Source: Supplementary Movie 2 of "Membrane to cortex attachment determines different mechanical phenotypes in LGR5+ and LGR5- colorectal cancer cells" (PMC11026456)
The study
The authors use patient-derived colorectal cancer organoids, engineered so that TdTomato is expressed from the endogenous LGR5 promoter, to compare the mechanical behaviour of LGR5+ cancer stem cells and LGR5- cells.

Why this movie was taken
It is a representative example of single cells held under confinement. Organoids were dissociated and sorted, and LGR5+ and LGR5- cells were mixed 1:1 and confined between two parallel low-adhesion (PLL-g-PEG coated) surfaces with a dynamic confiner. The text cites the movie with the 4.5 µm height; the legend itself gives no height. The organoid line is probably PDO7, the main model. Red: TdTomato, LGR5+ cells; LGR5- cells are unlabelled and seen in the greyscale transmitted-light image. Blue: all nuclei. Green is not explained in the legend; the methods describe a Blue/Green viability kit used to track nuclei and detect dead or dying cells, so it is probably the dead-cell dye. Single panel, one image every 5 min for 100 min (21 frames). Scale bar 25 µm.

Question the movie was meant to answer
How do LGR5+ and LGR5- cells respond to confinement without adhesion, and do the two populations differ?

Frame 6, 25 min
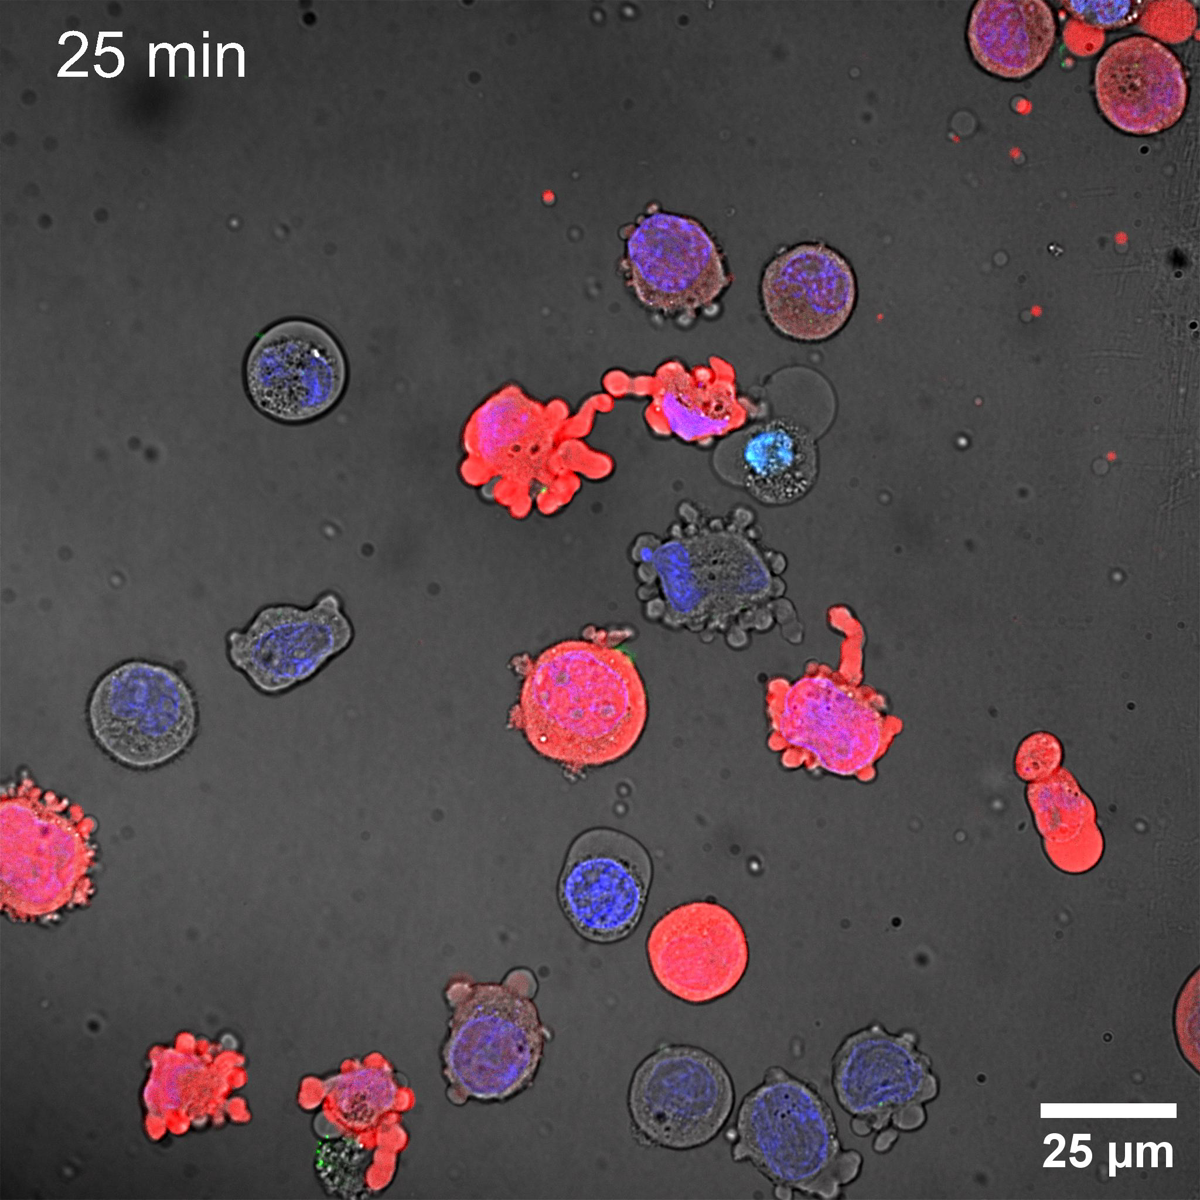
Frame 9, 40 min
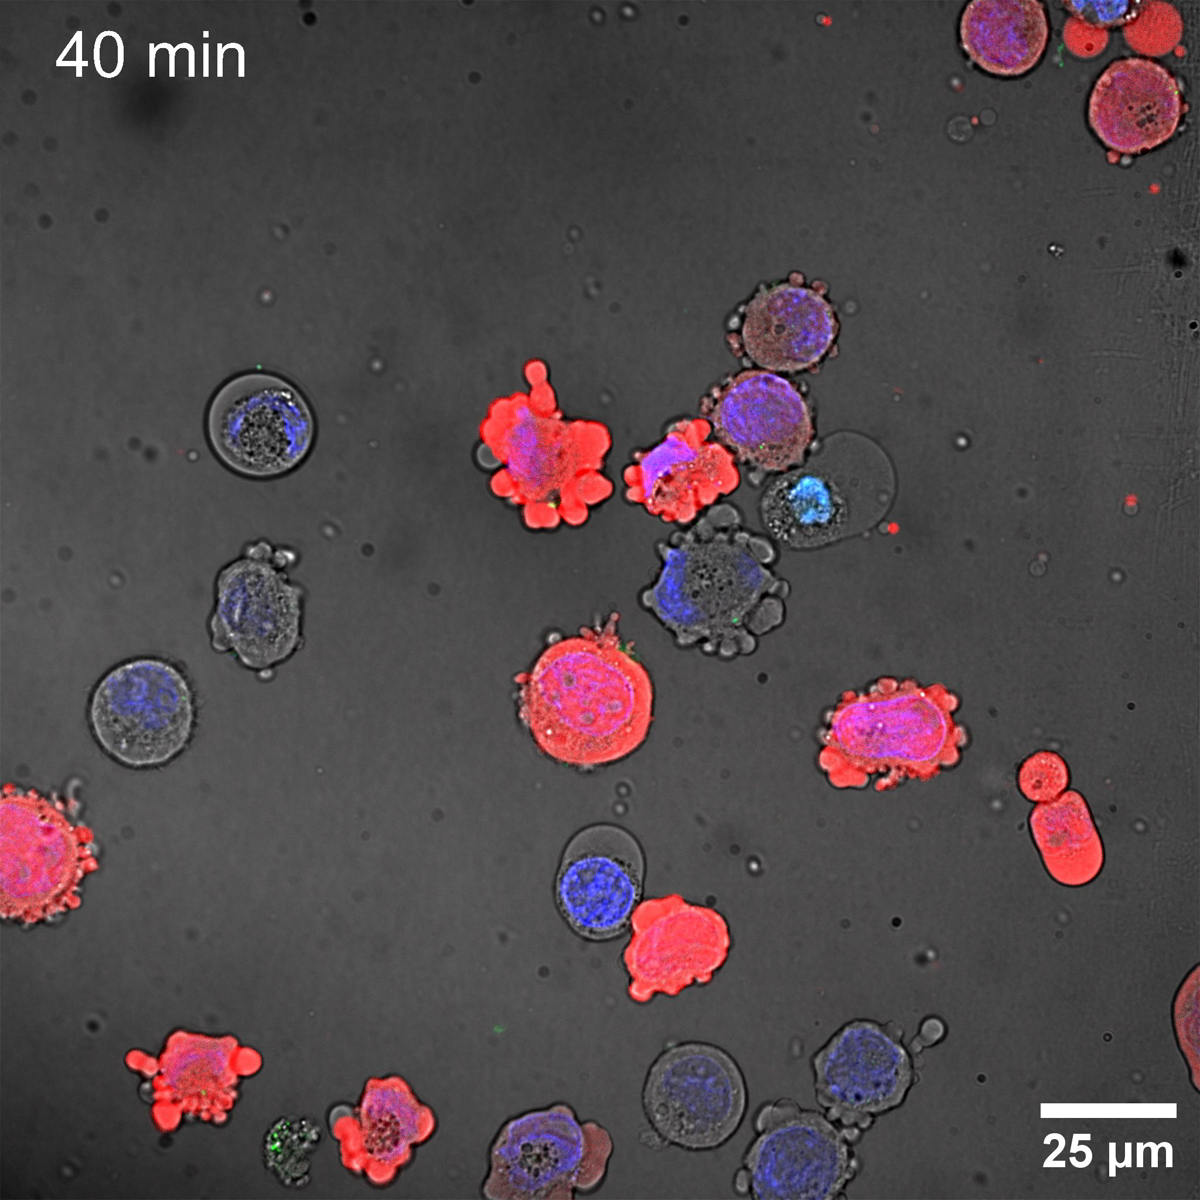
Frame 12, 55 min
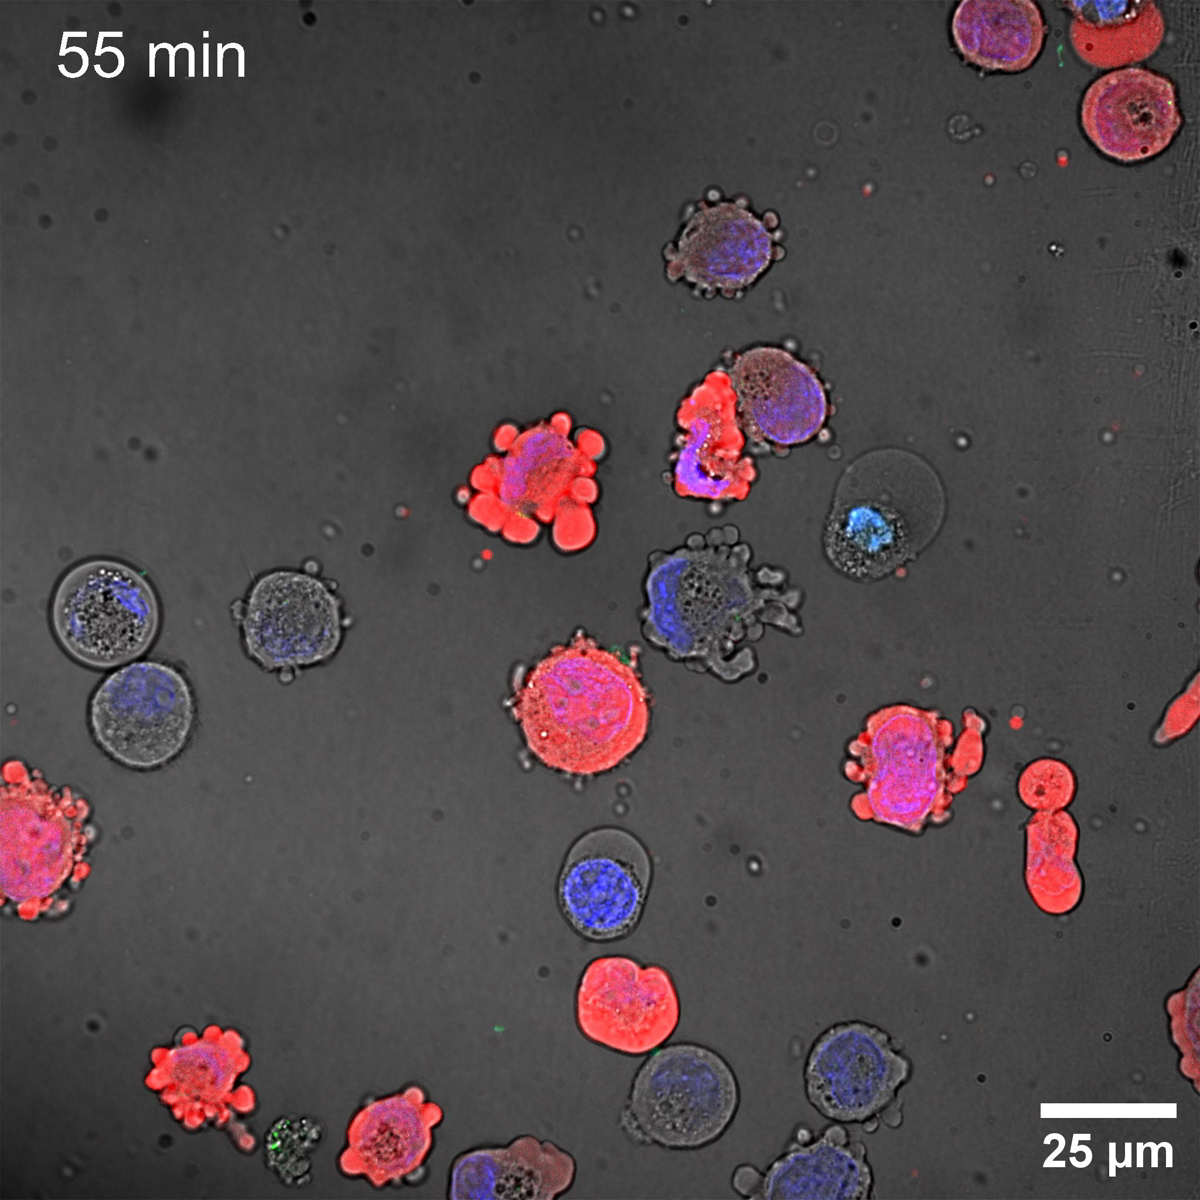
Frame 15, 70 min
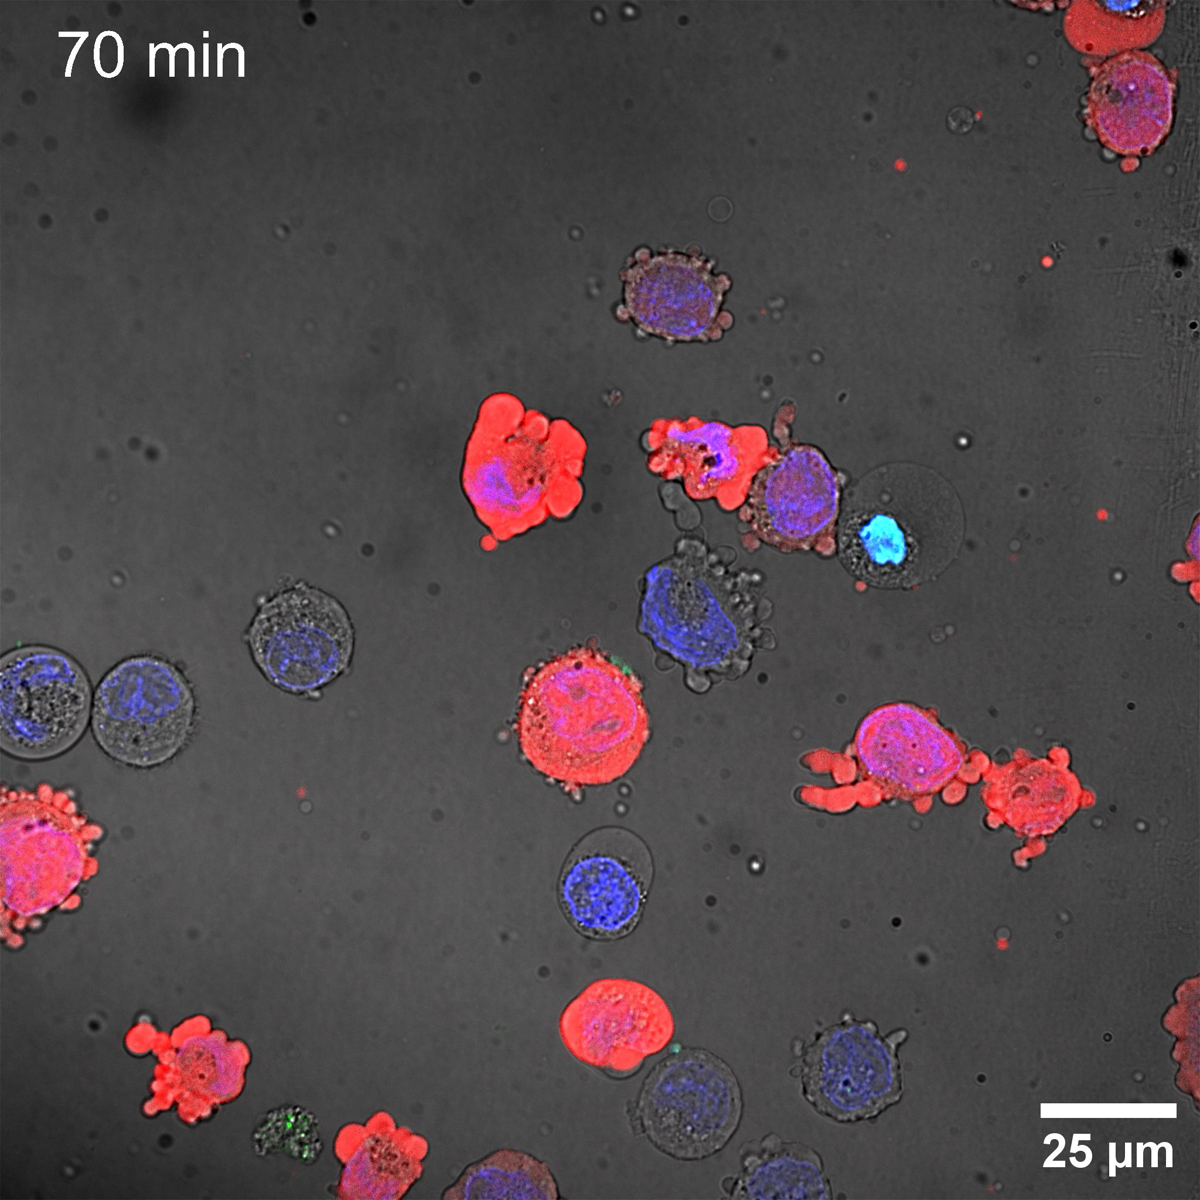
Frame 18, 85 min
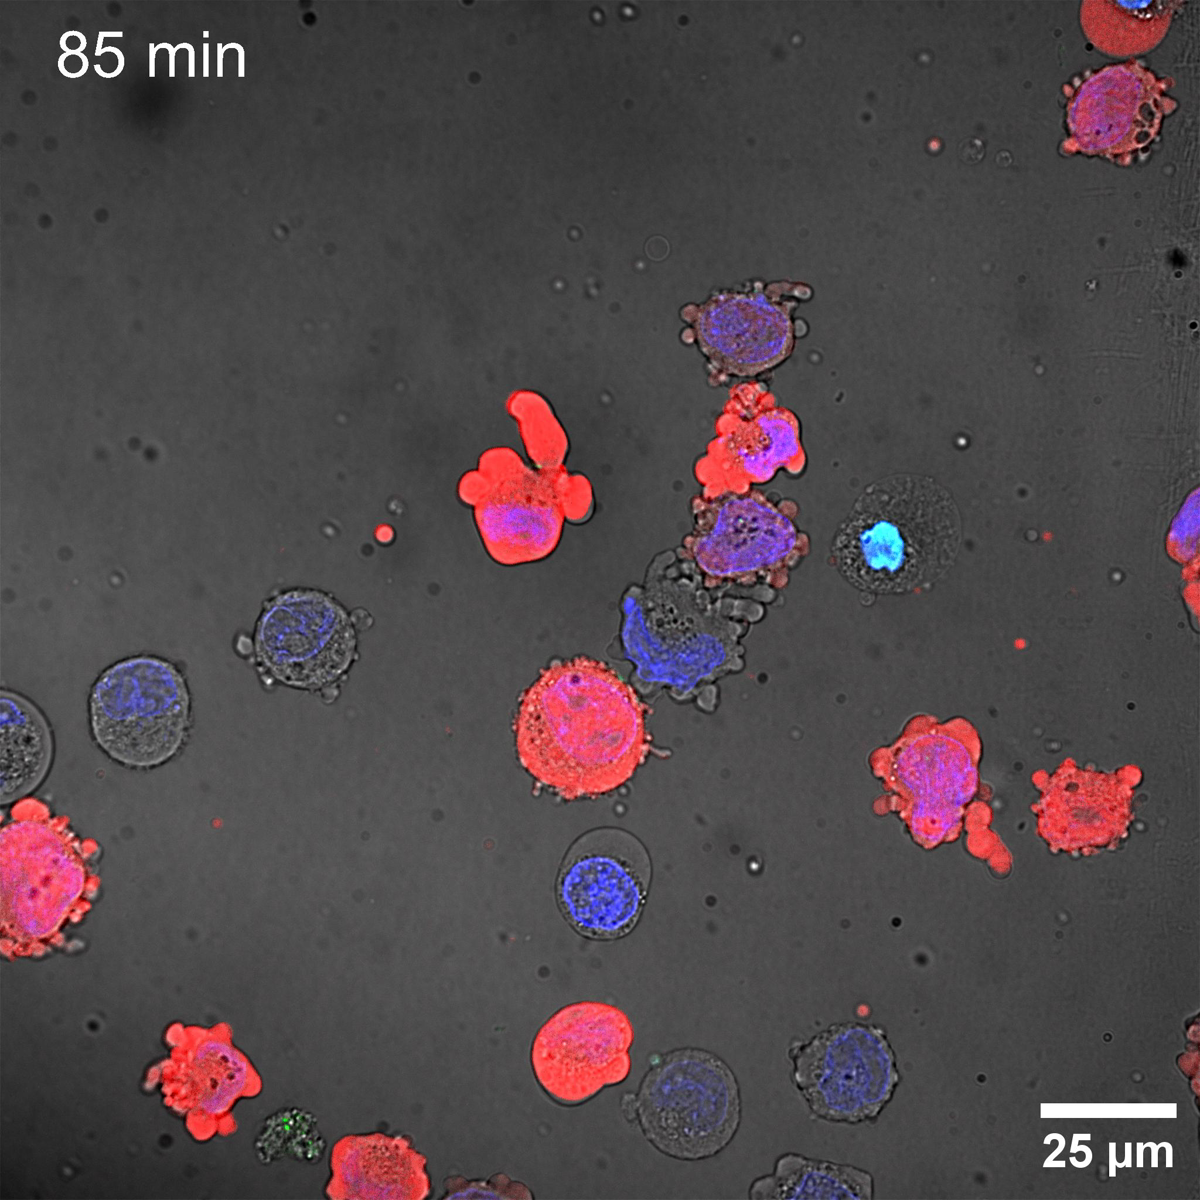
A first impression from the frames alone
Nuclei progressively wrap around a vesicle-rich centre in both LGR5 states. Seen: the large LGR5- cell's nucleus is oval or elongated up to 20 min, crescent-shaped from 25 min, sharply bent by 85 min and V-shaped at 100 min, always with vesicle-rich cytoplasm in the hollow. The small LGR5+ nucleus is already indented at 0 min and stays contorted. The weakly positive cell's nucleus is oval at 45-60 min and becomes indented or triangular by 100 min. Established: flat confinement alone should broaden a nucleus, not fold it, and centrosomal microtubules or soft lamina can indent nuclei in other cells. Inference: packed organelles or a centrosome-centred cytoskeleton push on a softened nucleus, a slow load within the cell that is independent of LGR5 state.

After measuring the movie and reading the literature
Squeezed cancer cells' nuclei curve around granular cytoplasm
In all five movies examined of colon cancer cells flattened between non-sticky plates, some nuclei form a crescent, C or ring around granular, vesicle-containing cytoplasm, but only 7 of the 15 such nuclei followed were more folded at the end than at the start, so steady progressive wrapping is not a general rule and its cause is untested.

Patient-derived colorectal cancer cells were held between two non-adhesive plates. The first reader proposed that nuclei progressively wrap around vesicle-rich cytoplasm in both LGR5 states, loaded from within. The cause cannot be tested here: there is one focal plane, no marker of microtubules, centrosome, actin, lamina or lysosomes, and no inhibitor. The progressive part, which can be tested, holds in only 7 of 15 folded nuclei followed across five movies.

In the named group, one of three cells shows a net gain. The large LGR5- nucleus starts at a solidity near 0.95, dips to 0.84-0.87 at 10-15 min, returns to 0.94, and ends at 0.58 as a V around a granular hollow. Between 25 and 60 min its signal is about half and doubles in one step at 65 min; isolated cells do not double, although focus appears to shift. That crescent is at least partly an optical section. From 65 min the signal is full and the fold remains. The small LGR5+ nucleus folds to 0.71-0.74 and recovers to 0.91. The weakly positive one deforms only at the end, touching two cells. Two neighbours and a non-blebbing cell stay at 0.92-0.98.

The shape recurs in 4 of 4 other confinement movies opened. Of the 15 nuclei, 9 are clearly red and 3 clearly unlabelled, so both states can show it; rates were not compared. Of four cells with growing vesicles, three folded more and one opened. In one Movie 11 cell the nucleus thins to a ring around vacuoles carrying the iMC-linker. Two of 13 assessable folded nuclei later turned green, so death contributes in some.

The best account, at about even odds, is crowding. In confined melanoma cells, large blebs generally exclude the nucleus and largely exclude organelles, which remain in the cell body. A nucleus sharing that small flat space may bend around the cluster. Microtubule-rich intrusions or a central actin pool beside clustered organelles are known alternatives in other cells.

The source paper displays such nuclei in Fig. 2f and 2h; the text read discusses bleb class, death and speed. Supplementary figure images on confinement were not opened. What remains new is an undescribed, recurrent shape in these cells, of a known kind. A z-stack with lamin, tubulin and lysosome labels, with and without nocodazole, would decide.

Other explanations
1. Microtubules or dynein at a centrosome shape the nucleus and gather the vesicles: about 20%. For: compact granular centre; microtubule-rich intrusions indent nuclei in SRSF2-mutant leukaemia cells. Untested here.
2. Early death or chromatin condensation into crescents and rings: about 12%. For: index nucleus shrinks and brightens at 100 min (5,027 to 4,005 px; mean 79 to 92); 2 of the 13 folded nuclei in which the green dye can be judged turn green, one in Movie 5 and one Movie 3 LGR5- cell at 100 min, both folded beforehand. Against: 11 of 13 not seen to turn green in the frames viewed (Movie 11 excluded, because cyan there is the linker); the small LGR5+ nucleus relaxes.
3. Optical section of a tilted or cup-shaped nucleus: about 10% as the whole account, but a substantial part of 25-60 min in the index cell. Other movies also have one plane only, so true 3D shape is untested. Against: the fold remains at full signal from 65 min.
4. Pushing by neighbours or other causes: about 8% generally; plausible for the weakly positive cell, touching two cells at the end. Isolated cells in Movies 4 and 5 also fold.

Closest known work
Nearest opened: PMC4522647 (passages), confined non-adherent melanoma cells; leader blebs generally exclude the nucleus and largely exclude membranous organelles. Same geometry; no nuclear wrapping in the passages read. Left as new: the crescent, C or ring nucleus around granular cytoplasm in colorectal cells, described for 15 nuclei in five movies.
PMC11026456 (source, opened): displays such nuclei in Fig. 2 without describing them.
PMC12307229 (opened, passages): compressed dendritic cells gather centrosome, Golgi and lysosomes in front of the nucleus beside a pushing central actin pool; no crescent in the passages read.
PMC10981050 (opened, passages): microtubule-rich intrusions with deep nuclear indentation in leukaemia cells, bent nuclei in wild type; no confinement.
PMC8019731 and PMC9376816 (search openings only): microtubule-dependent neutrophil hypersegmentation; nuclei deforming like a drop around external obstacles.

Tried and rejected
Population solidity over time with a relative threshold showed no consistent rise in folding: fraction of nuclei below 0.85 went 0.76 to 0.80 in Movie 2, 0.81 to 0.77 in Movie 3, 0.74 to 0.70 in Movie 4, 0.97 to 1.00 in Movie 5. It also failed its control, since speckled smooth nuclei scored as folded (0.66-0.86), so it neither supports nor excludes a trend; its per-cell values are used only for nuclei seen to be folded. With an absolute threshold the field median in Movie 2 fell from 0.87 to about 0.80, but changing focus and membership confound it. Rejected: steady progression as a rule (7 of 15); 'independent of LGR5 state' as a rate claim (not compared); pure focus artefact for 65-100 min. No duplicate frames; blue saturation about 1%; dark out-of-focus shadow elsewhere in frames 7-8.

